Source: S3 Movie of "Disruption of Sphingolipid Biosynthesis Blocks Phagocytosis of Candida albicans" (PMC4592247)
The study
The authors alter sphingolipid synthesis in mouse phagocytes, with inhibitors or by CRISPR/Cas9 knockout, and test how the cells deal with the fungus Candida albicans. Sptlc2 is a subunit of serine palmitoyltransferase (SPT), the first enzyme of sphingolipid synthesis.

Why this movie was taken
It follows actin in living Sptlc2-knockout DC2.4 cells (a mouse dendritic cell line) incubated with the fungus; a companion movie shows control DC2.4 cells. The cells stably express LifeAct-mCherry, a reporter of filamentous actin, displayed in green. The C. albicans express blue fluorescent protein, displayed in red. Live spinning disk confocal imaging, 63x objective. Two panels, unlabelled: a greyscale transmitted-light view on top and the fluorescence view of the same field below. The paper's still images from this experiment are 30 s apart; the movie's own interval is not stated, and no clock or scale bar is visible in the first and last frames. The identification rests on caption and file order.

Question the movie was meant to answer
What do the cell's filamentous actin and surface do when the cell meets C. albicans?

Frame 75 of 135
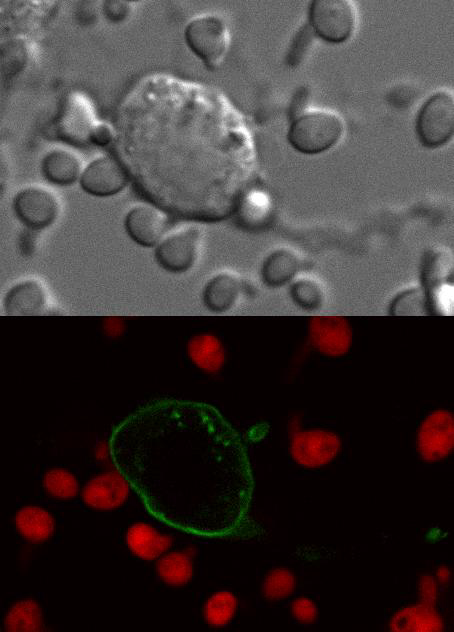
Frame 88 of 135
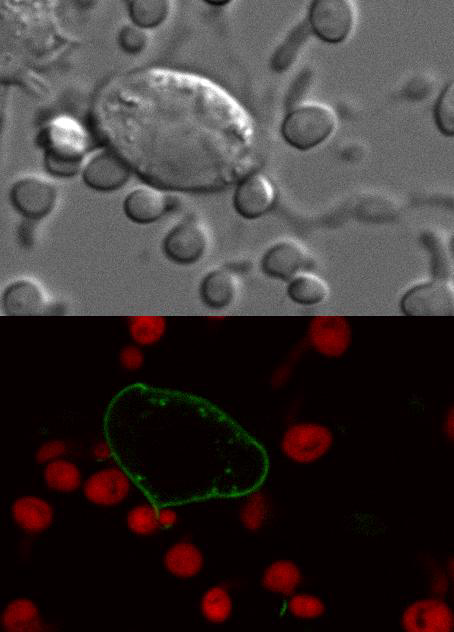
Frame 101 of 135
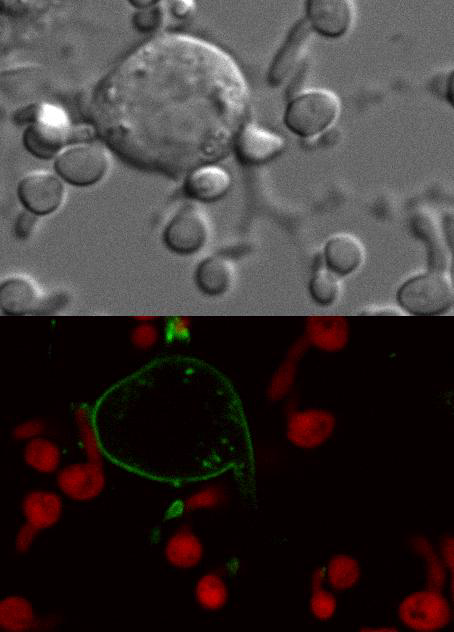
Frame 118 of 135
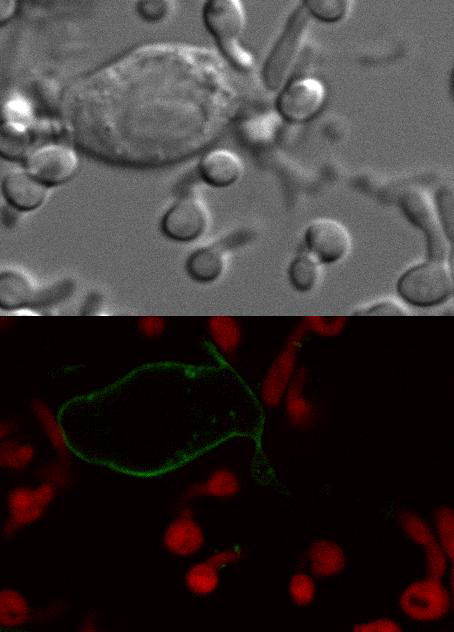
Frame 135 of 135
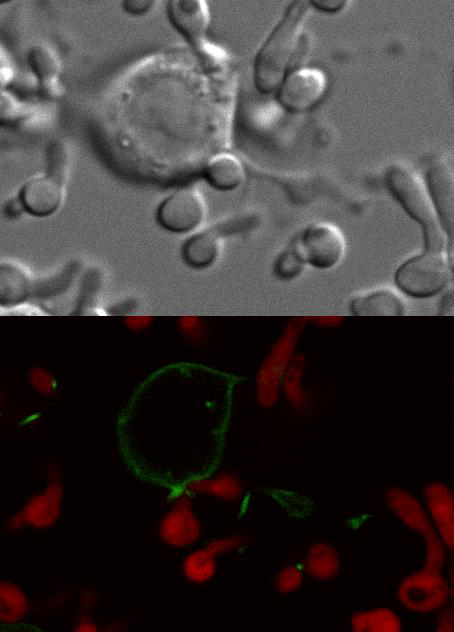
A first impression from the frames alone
The broken capture tether forms two linked beads that stay LifeAct-bright after losing visible contact with the cell. Seen: the process becomes a thread with a bulb (frame 100), parts from the cortex in this plane (frame 101) and appears as two bulbs joined by a narrow neck (frame 104). It is bright and spiky at frame 108 and a short streak at frame 112. Established: membrane tubes can pearl when tension and cortical support change. Inference: the knockout cell may leave a membrane-bounded, actin-containing fragment near the fungus. Altered lipid composition could favour pearling or scission, but that link is a guess. The brightening could be actin contraction, renewed assembly or a focus change.

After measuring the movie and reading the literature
Beaded actin process probably stays attached, then retracts
In one event, a bright beaded piece of an immune cell's protrusion looks cut off next to a yeast in the confocal slice, but the transmitted-light view shows a strand running from it towards the cell, and most of it then moves back to the cell, so it is probably an attached process bending out of focus.

What cannot be shown comes first. For frames 101-107, when the process looks cut, no link to the cell is demonstrated: the bud's shadow covers the gap, and the path test at 107 was negative. There is no z-stack or membrane marker, and this is one event in one knockout cell.

The description itself is right. The process that had held a yeast since about frame 80 is a thread with a bulb at 100, is 11 px from the cortex at 101, and forms two bulbs with a thin neck at 102-106. Summed green rises 1.8-fold from 101 to 106 while the cell's median stays at 31-36. It is spiky at 108 and two streaks at 109-112.

The inference of a severed fragment is not supported. In transmitted light the cell margin points towards the bead at 108-110, and a branched strand follows at 110-112, with the green streaks on two of its arms. A dark path through strand and bead is deeper than all 30 comparison paths in 5 of 5 frames, 108-112. The test includes the bead's own darkness, and a window in the same frame also gave a weaker signal, so the link to the margin rests partly on the eye.

The piece then comes back. The lower streak's gap falls 40, 35, 20, 8 px over 111-114; the upper arm joins the cortex at 114 and leaves a short spike there at 115-117. The lower arm's disappearance at 115 could be defocus. A faint 16-px spot near the yeast at 116 is the only possible remnant; there is none above background at 115 or 117-123.

This slice does make attached parts look cut off: a lobe joined to the cell at 46-48 is an isolated ring and streak at 49-57 and joined again at 58-61. That is one clear case. Automatic linking does not generalise it, as only 2 of 9 longer tracks end on the cell. The control shows one similar streak before a cup, though fewer islands were counted there.

I put an attached process that bends, releases and retracts at about 80%; cut then recapture at about 9%; a lasting fragment at about 6%. Pearling and the source of the brightening are untested, and no sphingolipid effect can be inferred. The paper shows frames near 33-38 and does not mention the event. Holding and releasing prey by filopodia is known.

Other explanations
1. True scission leaving a lasting free fragment: about 6%. For: in-plane gap for 13 frames; no link shown at 101-107; faint spot by the yeast at 116. Against: strand at 108-112, return, nothing above background at 115 and 117-123.
2. Scission at 101, recapture by 108: about 9%. Not excluded; needs two events.
3. Fragment of a neighbour or debris: about 3%. Against: continuous with this cell at 96-100.
4. Pearling of an attached tube (shape only, compatible with the best explanation): about 20%. For: two bulbs and a neck at 102-106. Against: only two bulbs, turning into spikes and streaks. No membrane marker.
5. Sphingolipid loss as cause: untestable, one knockout and one control cell.

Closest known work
Nearest opened: PMC3791455 (passages): macrophage filopodia attach to bacteria, pull, and some contacts break. Same attach-pull-release behaviour; differs in prey and has no beading.
PMC2820528 (passages): dendritic-cell fungipods, actin tethers to yeast; human cells, hours-long, rarely or not induced by C. albicans.
PMC6750930 (passages): macrophage filopodia leave about 30 nm membrane particles behind; here most of the piece returns.
PMC11473597, PMC7617726 (summaries only): migrasomes on retraction fibres, left behind.
Left as new: only the two-bulb shape of one process in one knockout cell. No paper found on SPT loss and tether pearling or scission.

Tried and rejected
Fixed-row dark minima as a bridge test: swamped by the bud shadow at 105-107. Single-point depth threshold: contaminated null; replaced by the path test, which passes at 108-112 and fails at 107. Count of isolated islands near the cell, 98 of 135 frames here and 4 of 110 in the control: this goes against 'equally common in controls', but I do not read it as genotype, since the threshold was tuned here, display scale differs, n is one cell each, neighbours are counted, and control streaks visible at 71, 72 and 82 were missed. Automatic linking of islands: 80 tracks, 9 lasting at least 4 frames; only 2 of 9 end where the cell lies next frame, several drift away or belong to neighbours, and it missed the return of the lower streak (end distance 27 px) because the piece fell below its size limit. So it does not show that islands generally rejoin; I rely on the eye-checked case at 46-61.

